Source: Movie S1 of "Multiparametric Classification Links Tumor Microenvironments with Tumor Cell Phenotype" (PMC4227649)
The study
The authors use multiphoton microscopy of mammary tumours in living, anaesthetised mice to ask how tumour cells move and how this relates to their surroundings (collagen fibres, blood vessels, macrophages, tumour cell density).

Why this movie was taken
It is part of the basic description of tumour cell behaviour in untreated primary tumours. Human breast cancer cells (MDA-MB-231) expressing the cytoplasmic fluorescent protein Dendra2 were grown in the mammary fat pad of SCID mice. Two fields of view are shown side by side, labelled a (left) and b (right). Green: tumour cells. Purple: collagen fibres, seen by second harmonic generation. Red: blood vessels, labelled with injected Texas Red dextran. White: macrophages, labelled by taking up dextran. Each time lapse covers 30 min; the methods give stacks every 3 min with 5 µm z-steps, but the interval between the movie's frames is not stated. No clock or scale bar is visible.

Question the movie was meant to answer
Do tumour cells change position or shape over 30 min in each of the two regions, and if so, how and how much?

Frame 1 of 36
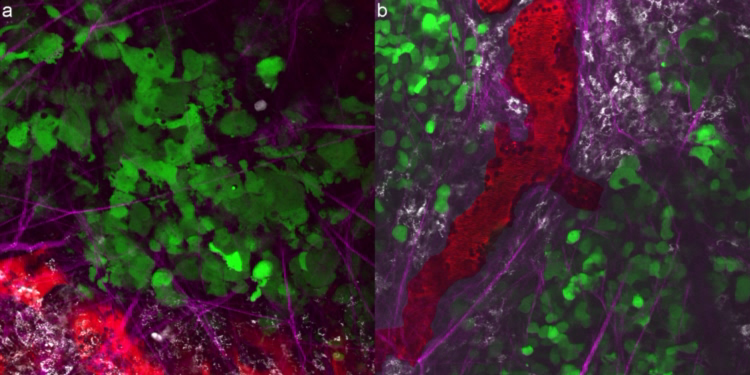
This is a living breast tumour in which human MDA-MB-231 cells share space with mouse collagen, vessels and macrophages. Dendra2 fills the tumour cells' cytoplasm, so it reports their outline and position. Dextran fills the vessel lumen, and macrophages that swallow it store it in vesicles, which explains their speckled look. In other work, carcinoma cells move by pushing out actin-driven protrusions, gripping or squeezing past matrix and contracting the rear; collagen can guide them, and macrophages can attract them with EGF. The movie asks whether cells in two different neighbourhoods actually travel or reshape within 30 min.

In region a, the tumour cells form a crowded, irregular mass, many with ragged or lobed edges that could be protrusions, although one frame cannot show whether they are active. Thin collagen fibres cross and border the mass, while vessels and dextran-loaded macrophages lie along one margin. In region b, a wide, branching vessel runs through the tissue, flanked by macrophages and collagen. Dark specks and streaks in its lumen are probably unlabelled blood cells, suggesting that it is perfused. Tumour cells here look mostly rounded and smooth, and are more separate near the vessel. That shape difference hints at different behaviour, but motility is still untested.

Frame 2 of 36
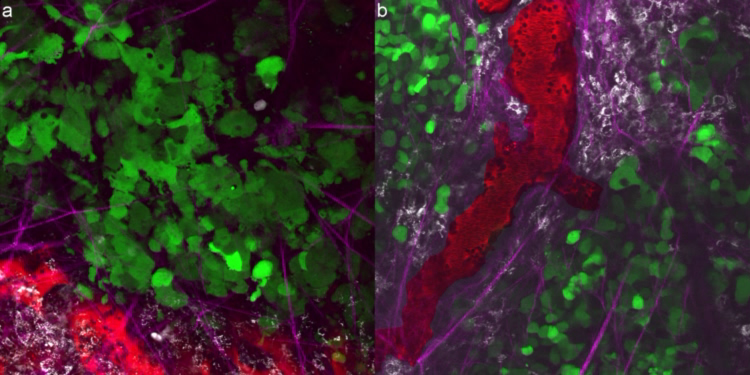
Tumour cells in both regions essentially hold their places over this first interval, and none clearly travels or extends a protrusion. In region a, the crowded cells keep the same neighbours. Part of the collagen fibre crossing the mass fades, while small tumour cell profiles appear or sharpen beside the vessel margin. A fibre is unlikely to be degraded, and several cells to arrive, in one step. Because matrix and cells change together, the tissue has more likely shifted slightly in depth, perhaps with breathing, so a different optical slice is seen. These new profiles are therefore not evidence of invasion.

In region b, tumour cells, collagen and macrophages along the vessel stay in register. The dark specks in the lumen are partly rearranged, which fits blood cells passing through, while similar specks remain near the wall and could be slow or adherent cells. One short interval cannot rule out slow migration, so the ragged edges in region a are still untested as active protrusions.

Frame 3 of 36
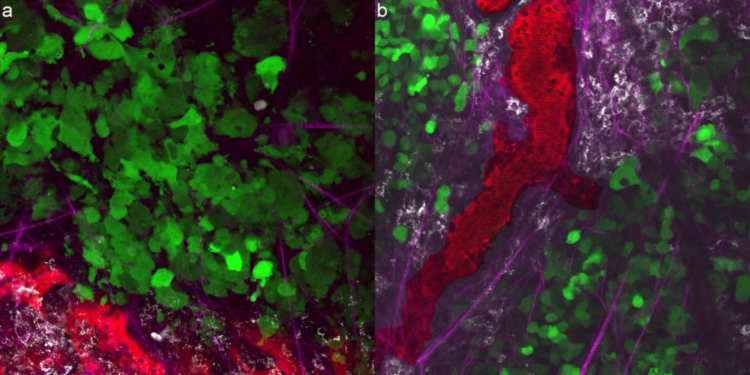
Tumour cells in region a still hold their places, and most of what looks like reshaping is better explained by the optical slice continuing to shift in depth. The fibre crossing at the left edge of the mass stays put while one of its arms and a thicker collagen band nearby fade, and the vessel edge beside them broadens. Over the same interval, a thin spindle-shaped tumour cell near those fibres becomes brighter and more continuous, without its neighbours moving. It was already faintly present, so it has probably come into focus rather than crawled in.

Two bright cells near the vessel margin lose the extensions they had and look more compact. Actomyosin-driven retraction could do this, but both change together with the collagen, so a different section through each cell is at least as likely.

In region b, the tumour cells, macrophages and fibres keep their positions and outlines. Only the specks in the lumen rearrange, which again fits flowing blood. Migration remains unseen in both regions.

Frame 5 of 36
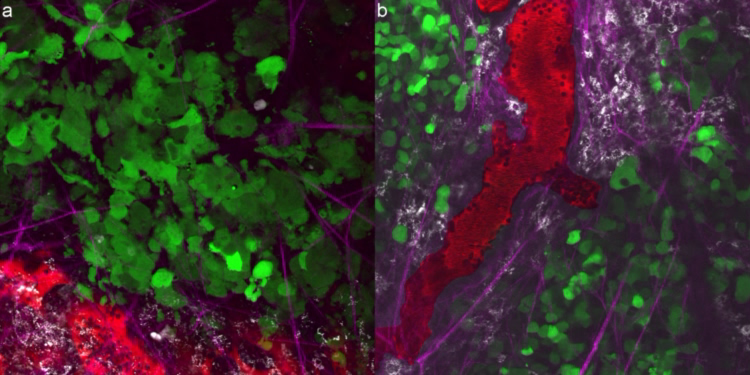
Tumour cells at region a's vessel-facing edge now change shape for real, although the mass keeps its place. In the first step the collagen and most neighbours barely change, so the same slice is being seen. Yet a new lobe swells beneath the bright round cell near the vessel margin, while that cell stays the same size. In the next step the new lobe joins an older one, and the bright lobed area becomes about four times larger than two frames earlier. Collagen does return then, as the slice shifts partly back, but at that similar earlier depth the lobes were much smaller. Depth alone therefore cannot explain the growth. Blebs are inflated by actomyosin contraction (PMC9337749), so this could be blebbing or cytoplasm flowing into a squeezing cell's front; fragmentation of a dying cell remains possible.

In the first step, another tumour cell, beside the vessel, also gains a rounded Dendra2 bulb about half a cell wide, overlapping the dextran-filled vessel. Whether it enters the lumen or lies over it cannot be resolved. The spindle-shaped cell joins the strand at its end, and a thin bud appears by the last frame on a cell higher in the mass.

In region b, tumour cells, macrophages and collagen hold still. The side branch gains a brighter dextran mesh around its dark specks, so its plasma share has probably risen slightly.

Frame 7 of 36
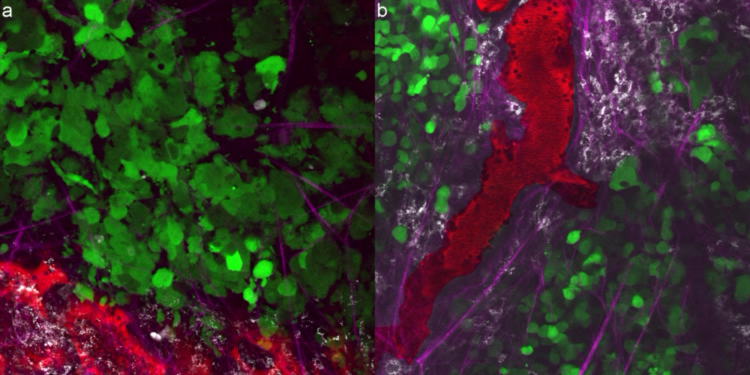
Two tumour cells in region a are putting out processes while most of the mass stays put. The lobes near the vessel margin first fuse into one rounded mass with hardly any change in the collagen. The mass then sends a tapering process toward the vessel, its tip lying about half a cell diameter further out than before. The slice also shifts in that second step, as collagen fades and the vessel edge is redrawn, so part of this process may simply have come into view. The bright round cell stays compact and does not follow.

The thin bud higher in the mass gives stronger evidence. It lengthens at each step into a slender protrusion about half a cell diameter long, reaching into the gap between cells, while its parent body stays still. Two earlier frames with collagen much like the last one showed no such process, so refocusing alone does not explain it. Actin polymerisation probably drives it, although no actin marker reports this. A second thin process begins to show on a neighbouring cell. The rounded bulb overlapping the vessel persists.

In region b, tumour cells, macrophages and collagen hold still. The side branch first dims, then gains a dextran-bright wedge at its junction with the trunk. Plasma-rich blood has probably replaced some of the unlabelled cells there, suggesting uneven flow.

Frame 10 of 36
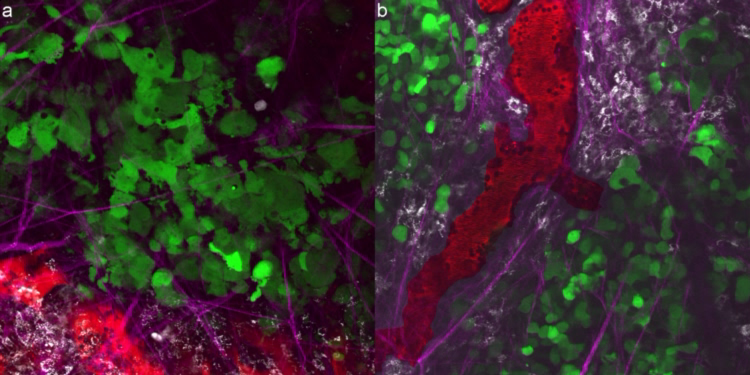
Tumour cells in region a keep extending processes while the slice stays steady, until the recording starts again. Over the first two steps collagen and neighbouring cells hardly change, which makes this the cleanest evidence of protrusion in the movie. The slender protrusion high in the mass lengthens to about two-thirds of a cell diameter, and the thin process on its neighbour also grows. Near the vessel margin, the lobed cell's process reaches further toward the vessel, then stays extended while the body behind it becomes smaller. Cytoplasm may be moving into the process, but the body's centre hardly moves, so this is protrusion and not yet travel. Nearby macrophages and collagen could guide such processes, but the movie does not test that.

The last frame then returns every cell, fibre and blood-cell pattern to exactly where it was in frame 1. Flowing blood could not repeat its pattern so precisely, so the movie has looped. The sudden loss of the protrusions, bulb and spindle-shaped cell is not retraction, and the sudden collagen is not new matrix.

In region b, tumour cells and collagen remain fixed through the ninth frame. The dextran-bright wedge in the side branch breaks up, then a bright streak re-enters from the junction and a second patch appears at its far end, before the loop restores the first pattern. Plasma and blood cells are probably mixing unevenly there.

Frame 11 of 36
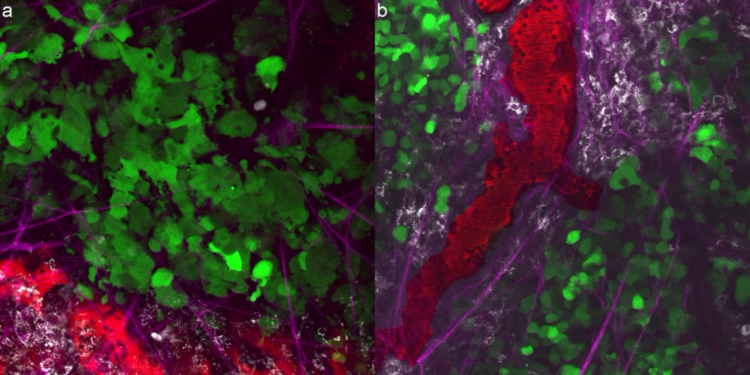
Nothing new happens to the tumour cells here: this step replays frames 1 to 2 exactly, including the arrangement of blood cells. The fading fibre, the brightening spindle-shaped cell and the small profiles beside the vessel margin are therefore the same single event seen again, not cells returning to old sites.

The second viewing does show what is stable at the start of the recording. In region a, the compact macrophages at both flanks and the cell bodies keep their places while cells and matrix change visibility together, which fits a shift in depth. The lower lobe near the vessel margin shows no growth in this step, and the slender protrusion high in the mass is not yet present. The finger-like edges of cells bordering the collagen show no clear advance.

In region b, tumour cells, macrophages and collagen hold their positions. Specks in the lumen rearrange, probably because blood is flowing, but this is the same pattern as before and gives no second measurement.

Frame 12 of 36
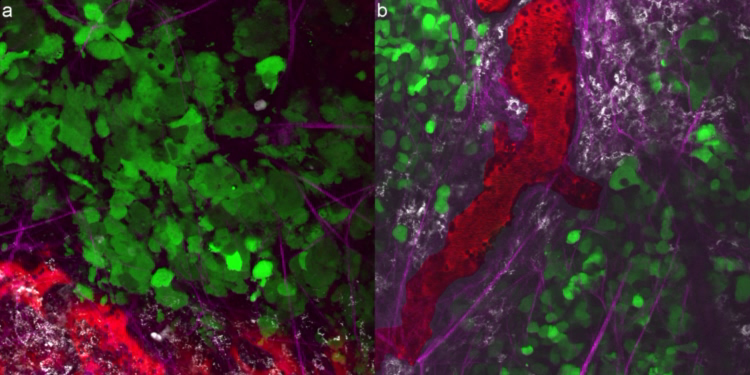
The tumour cells again show nothing new, because this step replays frames 2 to 3. The spindle-shaped cell brightens at its old site as the neighbouring collagen fades, and the bright angular cell loses its pointed extension while its round neighbour's lower lobe shrinks. These are the same changes as before. Their recurrence cannot be used to choose between retraction and a new section.

The original argument still stands: several cells and the matrix change together without moving sideways, so the slice has probably shifted in depth. The strand beyond one end of the spindle-shaped cell is visible but still separated from its body by a gap. The tumour cell beside the vessel shows a narrow stalk over the dextran signal, without a rounded bulb.

In region b, tumour cells, macrophages and collagen hold still while lumen specks rearrange. Dextran in the side branch is about as bright as one frame earlier, so there is no clear change in its share of plasma.

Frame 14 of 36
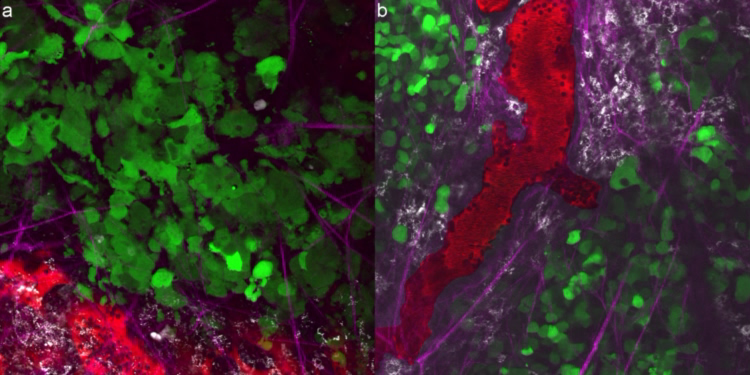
The tumour cells repeat frames 3 to 5, including the strongest swelling of the lobes near region a's vessel margin. This is the same event and not a second cycle of blebbing. It does let the order be checked: the new lobe appears while the collagen beside it is steady, and only afterwards does the fibre regain its stretch into the mass. Lobe growth therefore begins before the depth change and cannot be caused by it. The angular cell's pointed extension, by contrast, partly comes back together with collagen, as expected if a different section of an unchanged cell is being cut.

The rounded bulb on the cell beside the vessel also appears in the steady step, and it persists when the slice shifts. Its growth is thus probably real, although its depth relative to the vessel wall remains unresolved.

In region b, tumour cells, macrophages and collagen hold still. The replayed side branch gains a dextran-bright mesh between its dark blood cells, so its plasma share is probably rising slightly, not falling.

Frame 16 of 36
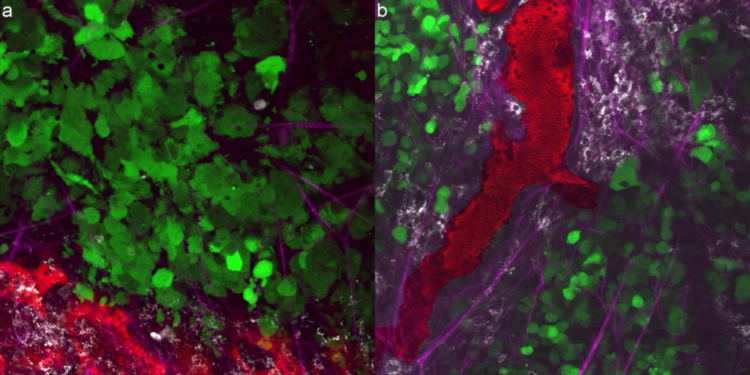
The tumour cells replay frames 5 to 7, so the matching cell outlines and collagen are a loop and not a return of the slice to an earlier depth. They neither weaken nor strengthen the case for blebbing. Within this one sequence, the lobes near region a's vessel margin first fuse into a rounded mass while the collagen is nearly constant. A tapering process then points toward the vessel as the collagen section changes.

The slender protrusion higher in the mass lengthens in both steps, one with the slice steady and one with it shifting, so its growth does not follow the depth change. The parent cell and its neighbours keep their places. This local extension from a stationary body fits exploratory protrusion better than travel.

In region b, tumour cells, macrophages and collagen hold still. The side branch dims and then receives the same dextran-bright wedge at its junction. Plasma-rich blood is probably entering beside cell-rich blood; in other work, plasma and red cells divide unevenly at microvascular branch points (PMC4552763).

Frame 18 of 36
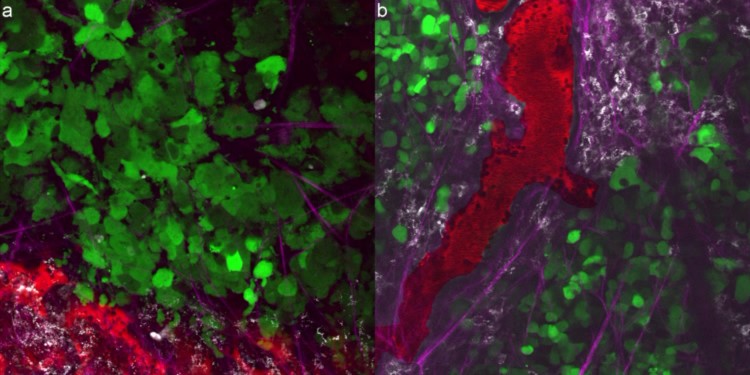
Tumour cells in region a are still putting out processes in this replay of frames 7 to 9, even though the matrix beside them stays constant. With the slice steady, most cell bodies do not move, which makes the few local changes convincing. The slender protrusion high in the mass reaches about two-thirds of a cell diameter, a second thin process lengthens on a neighbouring cell, and the process of the lobed cell near the margin extends toward the vessel before the body behind it shrinks. These changes are small and confined to a few cells, but they are resolved and are not produced by refocusing. The bright round and angular cells and most fringed edges barely alter.

Dark specks in region a's vessel rearrange, so blood cells are probably moving there too.

In region b, tumour cells, macrophages and collagen hold still. The dextran-bright wedge in the side branch breaks up, then a bright streak re-enters from the junction beside a small patch near the far end. Plasma and cell-rich blood probably remain unevenly mixed.

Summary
The recording is nine frames long and is shown four times: frames 10–36 repeat frames 1–9 exactly. The recurrences are not independent evidence, and the jump at frame 10 is the restart. Nine frames over about 30 min means roughly 3–4 min each.

In other work, macrophage EGF and tumour-cell CSF-1 form a loop that promotes breast cancer cell motility (PMC5894135). Here, most tumour cells stay among the same neighbours, but a few in region a change shape locally. Lobes near the vessel margin swell, fuse and send a process toward the vessel (frames 4–9). A slender protrusion grows from another cell (frames 5–9), and a rounded bulb appears on a cell beside the vessel (frame 4). Region a's slice also drifts in depth, mostly over frames 1–3 and 6–7 with a partial reversal at frame 5, which explains many other changes. In region b, tumour cells stay still beside a vessel whose blood-cell pattern keeps changing, probably through perfusion.

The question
Yes for shape in a few cells of region a; no clear travel in either region. In region a, the lobed mass grows about fourfold in area between frames 3 and 5, beginning while the collagen is unchanged, and by frame 9 its process reaches about 0.7 of a neighbouring cell's diameter closer to the vessel. The slender protrusion grows from nothing to about two-thirds of a cell diameter, partly in frames 7–9 where the slice is steady. Their parent bodies hardly move. An earlier 30 min intravital study counted movement only when a cell translocated at least one diameter (PMC3046446); no cell here clearly does so. The angular cell's lost extension and the spindle-shaped cell's initial appearance are mostly explained by depth drift. In region b, tumour cells show no clear displacement or large shape change, although tumour signal falls by about 8% and one macrophage beside the vessel shows less dextran signal, perhaps through slight depth drift. Without a scale bar, no speed in micrometres can be given.

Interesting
1. A tumour cell beside region a's vessel gains a rounded Dendra2 bulb, about half a cell wide, overlapping the dextran signal (frame 3 to 4, persisting to frame 9). Its appearance is fairly certain, because collagen is unchanged in that step. It could be an intravasating protrusion, a bleb or a lobe lying over the vessel. Finer z-steps with an endothelial label would decide, and a cortactin reporter could test for an invadopodium.

2. The vessel's side branch in region b changes between dextran-bright and cell-rich content (frames 5, 7, 9). Blood cells and plasma may divide unevenly at the junction, as described at other microvascular branches (PMC4552763). Changing content is fairly certain; the cause is not. Fast line scans with labelled red cells would measure flow and haematocrit.

3. Round dark bodies lie along the wall of this vessel, evident in frames 1 and 5. They could be adherent or slow leukocytes, or red cells near the wall. My confidence is low, since individuals cannot be followed across minutes. Labelling CD45 or Ly6G and imaging at video rate would separate these.

4. Some tumour cells in region a contain sharply rounded, Dendra2-free spaces, including a pair in one cell (frames 5, 9). These could be vacuoles, lipid droplets or engulfed material. Their presence is fairly clear but their identity is unknown. Lipid, lysosome and nuclear dyes, with finer z-steps, would test this.

